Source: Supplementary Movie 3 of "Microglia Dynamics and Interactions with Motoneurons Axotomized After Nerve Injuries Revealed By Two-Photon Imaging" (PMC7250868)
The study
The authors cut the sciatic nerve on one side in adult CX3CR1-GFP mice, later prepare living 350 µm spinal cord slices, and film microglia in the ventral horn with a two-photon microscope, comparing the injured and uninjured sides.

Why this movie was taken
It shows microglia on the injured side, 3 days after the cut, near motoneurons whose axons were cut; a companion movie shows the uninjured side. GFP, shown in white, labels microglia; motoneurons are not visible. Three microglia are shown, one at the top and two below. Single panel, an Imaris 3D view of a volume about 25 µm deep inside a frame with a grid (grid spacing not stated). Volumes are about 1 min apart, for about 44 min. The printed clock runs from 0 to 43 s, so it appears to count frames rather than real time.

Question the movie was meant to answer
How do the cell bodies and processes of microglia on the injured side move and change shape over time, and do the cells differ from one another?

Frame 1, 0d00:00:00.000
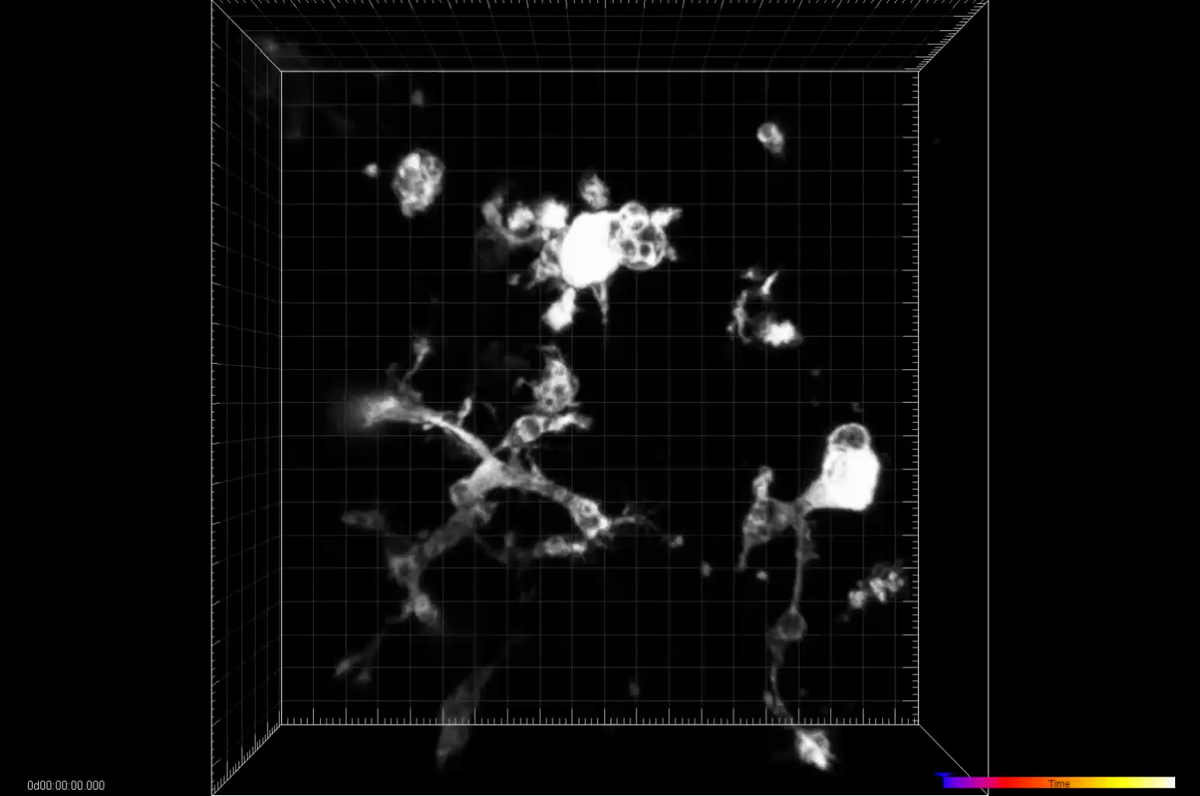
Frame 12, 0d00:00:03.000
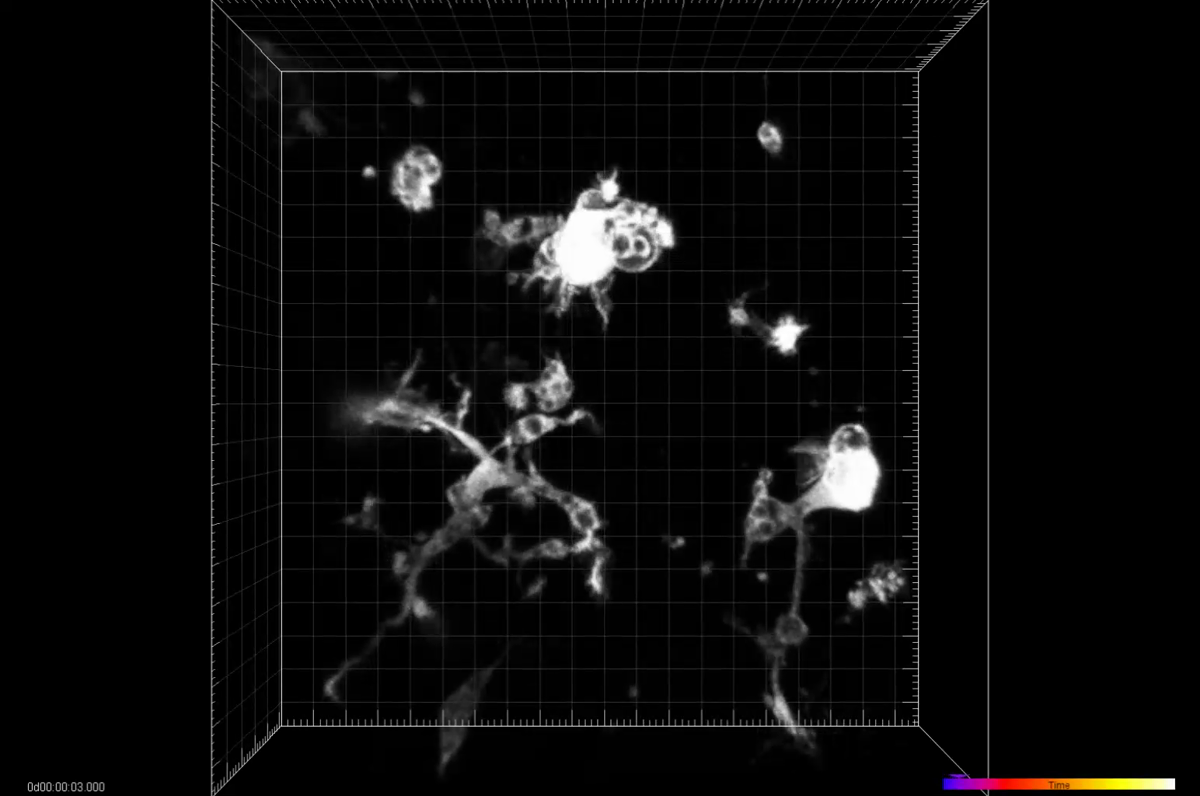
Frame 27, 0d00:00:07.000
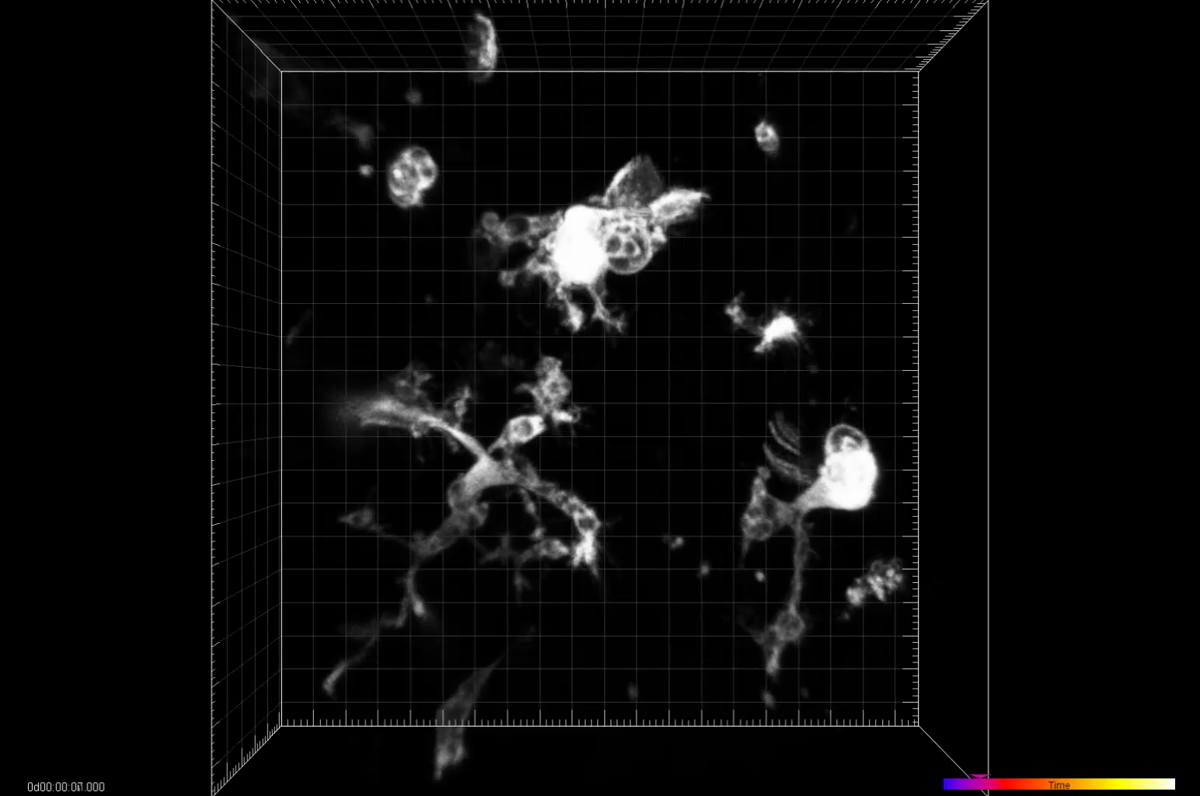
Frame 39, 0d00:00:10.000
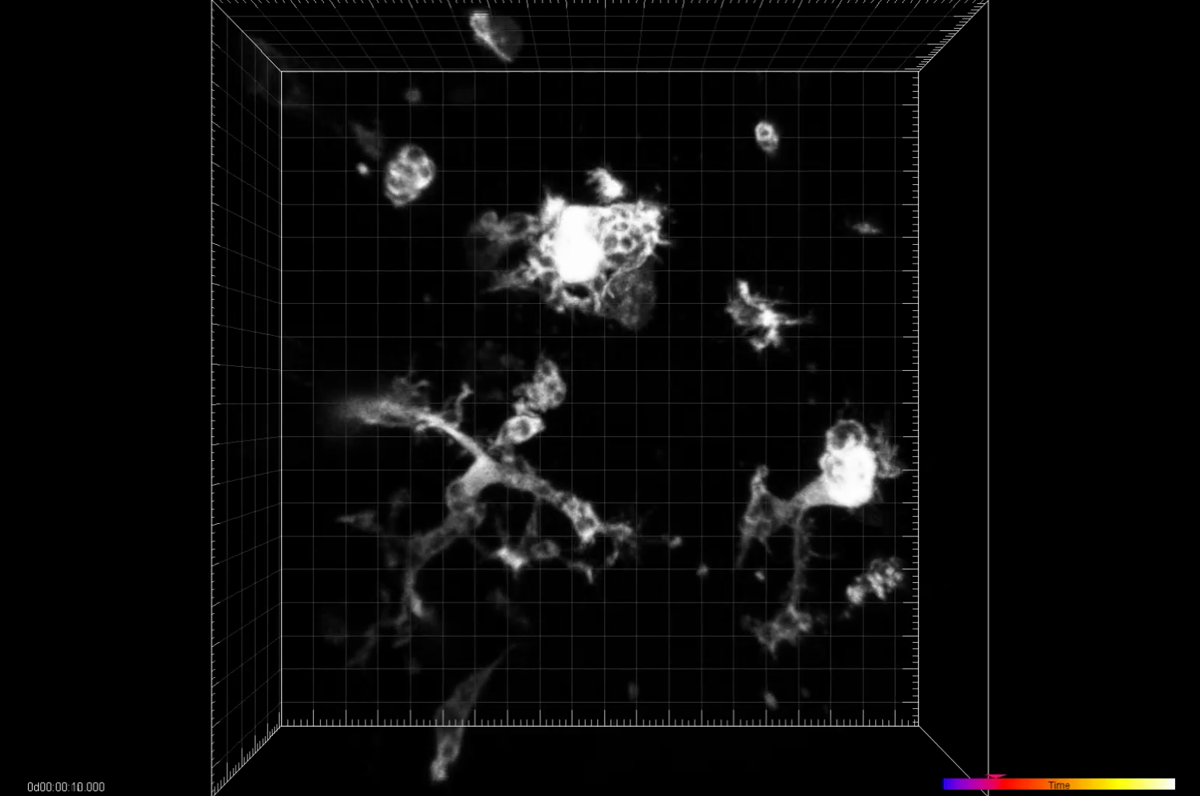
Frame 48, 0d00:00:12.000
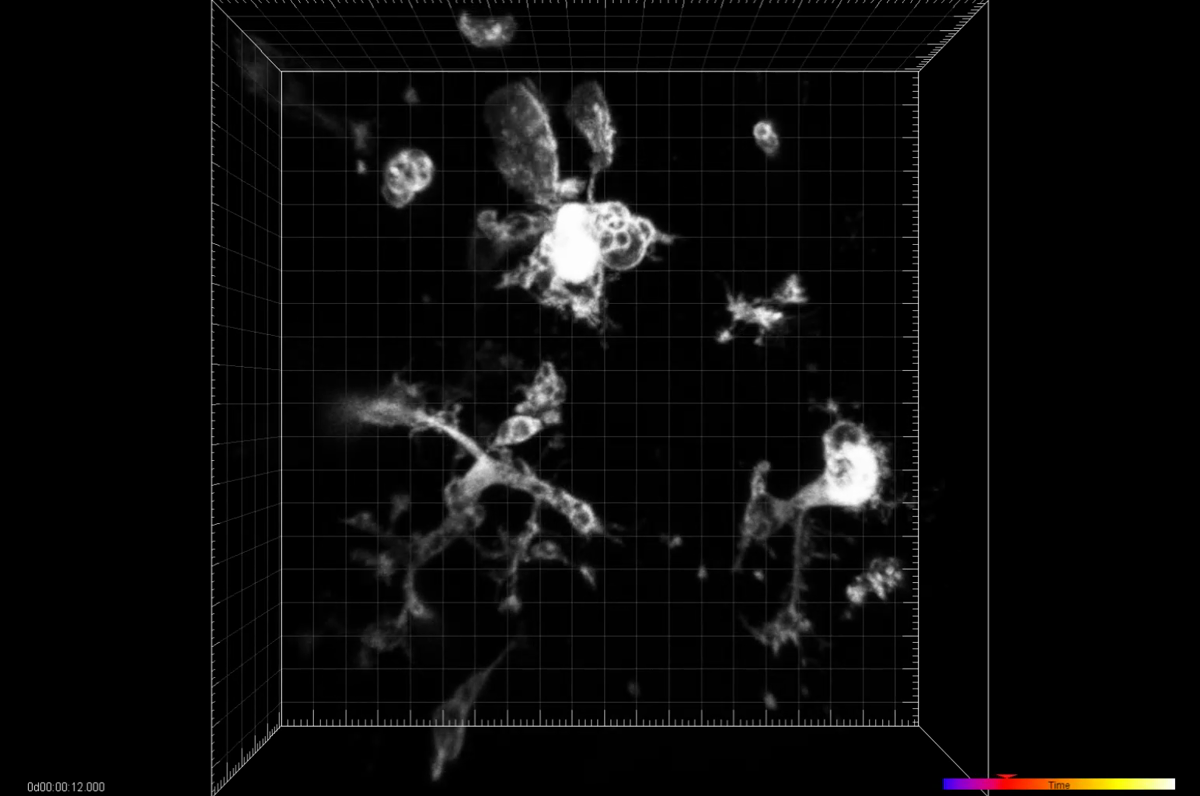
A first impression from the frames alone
A durable large vacuole changes from nested rings to nearly empty and then partitioned, resembling a central phagosome-collecting compartment. Seen: the large outline lasts throughout. It contains several small rings in frames 10-35, appears almost empty by frames 98-115, gains a crossing line by about 141-159, and the line breaks up by 171. Small rings remain along its upper edge. Established: zebrafish microglia have a single large compartment, the gastrosome, on which phagosomes converge and whose contents are processed. Inference: this may be an equivalent in adult mouse microglia near axotomised motoneurons, with inner vesicles fusing or being expelled and a new phagosome docking later. Alternatives are rings sliding above or below the large one in the 3D projection, or swollen vacuoles caused by slice stress.

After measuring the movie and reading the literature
Big bubble persists while smaller bubbles slide past
In one immune cell of an injured mouse spinal cord, a bubble roughly 7 micrometres wide keeps its size for 44 minutes while two smaller ones seen against it slide towards the cell body and fade, but this flattened view cannot show whether they were ever inside it or merged with it.

The tests that would decide this finding, orthogonal slices for nesting and lumen or membrane labels for fusion, cannot be run on a single rendered view. The appearance is therefore confirmed, in one compartment of one cell, and its cause is untested.

After repeated frames are collapsed to 44 volumes, the large outline is fitted in all 44, at a radius of 22-25 pixels, roughly 7 micrometres across by the scale bar of Figure 3g. At first it encloses, in projection, two small rings and at least two dark pockets. Around frames 38-47 the bar between the lower and right pockets is lost, although an overlying cup hides frame 42. The right ring is closed in 24 of 24 scored volumes up to frame 102 and breaks up at 107-110. A diagonal line is seen at frames 134-162, although the ridge measure behind it also responds to ring walls.

Both rings that could be tracked approach the soma faster than the outline does: the right one closes from 35 to 21 pixels and the left from 18 to 9, against 29 to 25 for the outline. This holds when soma position is measured by centroid or a bleach-scaled edge for the right ring. Cytosolic GFP leaves vacuoles dark, so bright inner walls most simply mean cytosol between separate vacuoles (inference). I favour small vacuoles sliding over, under or beside a larger one, at about 55%.

Some results go against that. The right ring fades while still well inside the outline, rather than sliding out of view, and the lost bar suits fusion equally. The constant radius does not help: one small vacuole fusing would add only 0.29 pixels, below the one-pixel fit scatter. Fusion stays a serious rival at about 28%.

The gastrosome reading has little specific support. One control-side cell also has a persistent large dark compartment, without comparable inner rings. The sequence is absent in the frames viewed of the other two movies, one too coarse to test.

The authors already show this cluster, ring and crescent included, and call the bodies phagosomes. Their supplement says that the top cell holds many large phagosomes and that, in another movie, phagosomes disappear on reaching the cell body. I found no description of this vacuole emptying or dividing in the passages read. Gastrosomes with microscopy and lipid evidence are reported elsewhere, in human stem-cell-derived microglia.

What is left as new is the time course of one vacuole in one cell. Orthogonal slices of the original stacks at frames 35-47 and 98-110 would separate overlap from fusion.

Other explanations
1. Fusion of small phagosomes into the large vacuole, about 28%. For: bar lost at f38-47; ring rim lost within the outline at f102-110. Against: f42 is obscured by an overlying cup; no vesicle is seen opening into the lumen. The constant radius is NOT evidence against: one small sphere would add only 0.29 px, while the fit scatter is about 1 px, so that test has no power.
2. Gastrosome equivalent, about 8%. For: large, persistent, beside the soma of a phagocytic cell. Against: a persistent large void also occurs in 1 control-side cell; no marker, lipid or EM evidence.
3. Slice or laser-stress vacuole, about 6%. For: the control cell has a void; soma shrinks and dims. Against: authors imaged within 4 h, over 50 um deep, and report stable cells.
4. Open cup or pocket, about 3%. Against: a round rim for 44 min against a mean cup life of 8.5 min.
The crossing line may be a wall between vacuoles, a fold or an overlying process; not separable here.

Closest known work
Nearest opened: PMC7250868 (source; passages, Fig. 3, supplement): same cell and phagosome cluster, and phagosomes disappearing at the soma. Left as new: the 44-minute course of this one vacuole and its neighbours, n = 1.
PMC13250125 (opened, passages): human iPSC microglia hold a single enlarged perinuclear gastrosome; it says zebrafish phagosomes fuse with one. Same: one large compartment plus phagosomes. Differs: human and fish cells, with EM and lipid evidence.
PMC9674339 (opened, passages): zebrafish phagosomes form at branch tips and travel to the soma, or form at the soma; no such sequence in passages read.
PMC13125305 (opened, passages): zebrafish vacuoles over 2 um and mouse CD68 compartments in development; a different readout.
PMC10911276 (opened, one reference hit): uninformative.
PMC11452621: tried, not available. Dev. Cell 2019 gastrosome paper: not opened, known through a citation.

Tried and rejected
Stage drift: reference objects move 0-2 px. Duplicate frames: collapsed to 44 volumes. Bleaching as the sole cause: the lumen darkens mostly at f38-71, when the field mean hardly changes (18.9 at f35, 19.1 at f66). Soma-edge retreat by bleaching as the cause of ring movement: checked with centroid and scaled edge, and the approach remains. First automatic ring track: jumped to the neighbouring crescent, replaced by hand-seeded centres. Radius as a fusion test: no power. Control void circle fit: unstable, 10-20 px, so no size claimed. Ridge measure: also responds to ring walls. Projection type is not stated in what I read, so brightness was not used to assign depth. Right-hand cell: a dark hole in its soma from about f54, undatable because of early saturation.

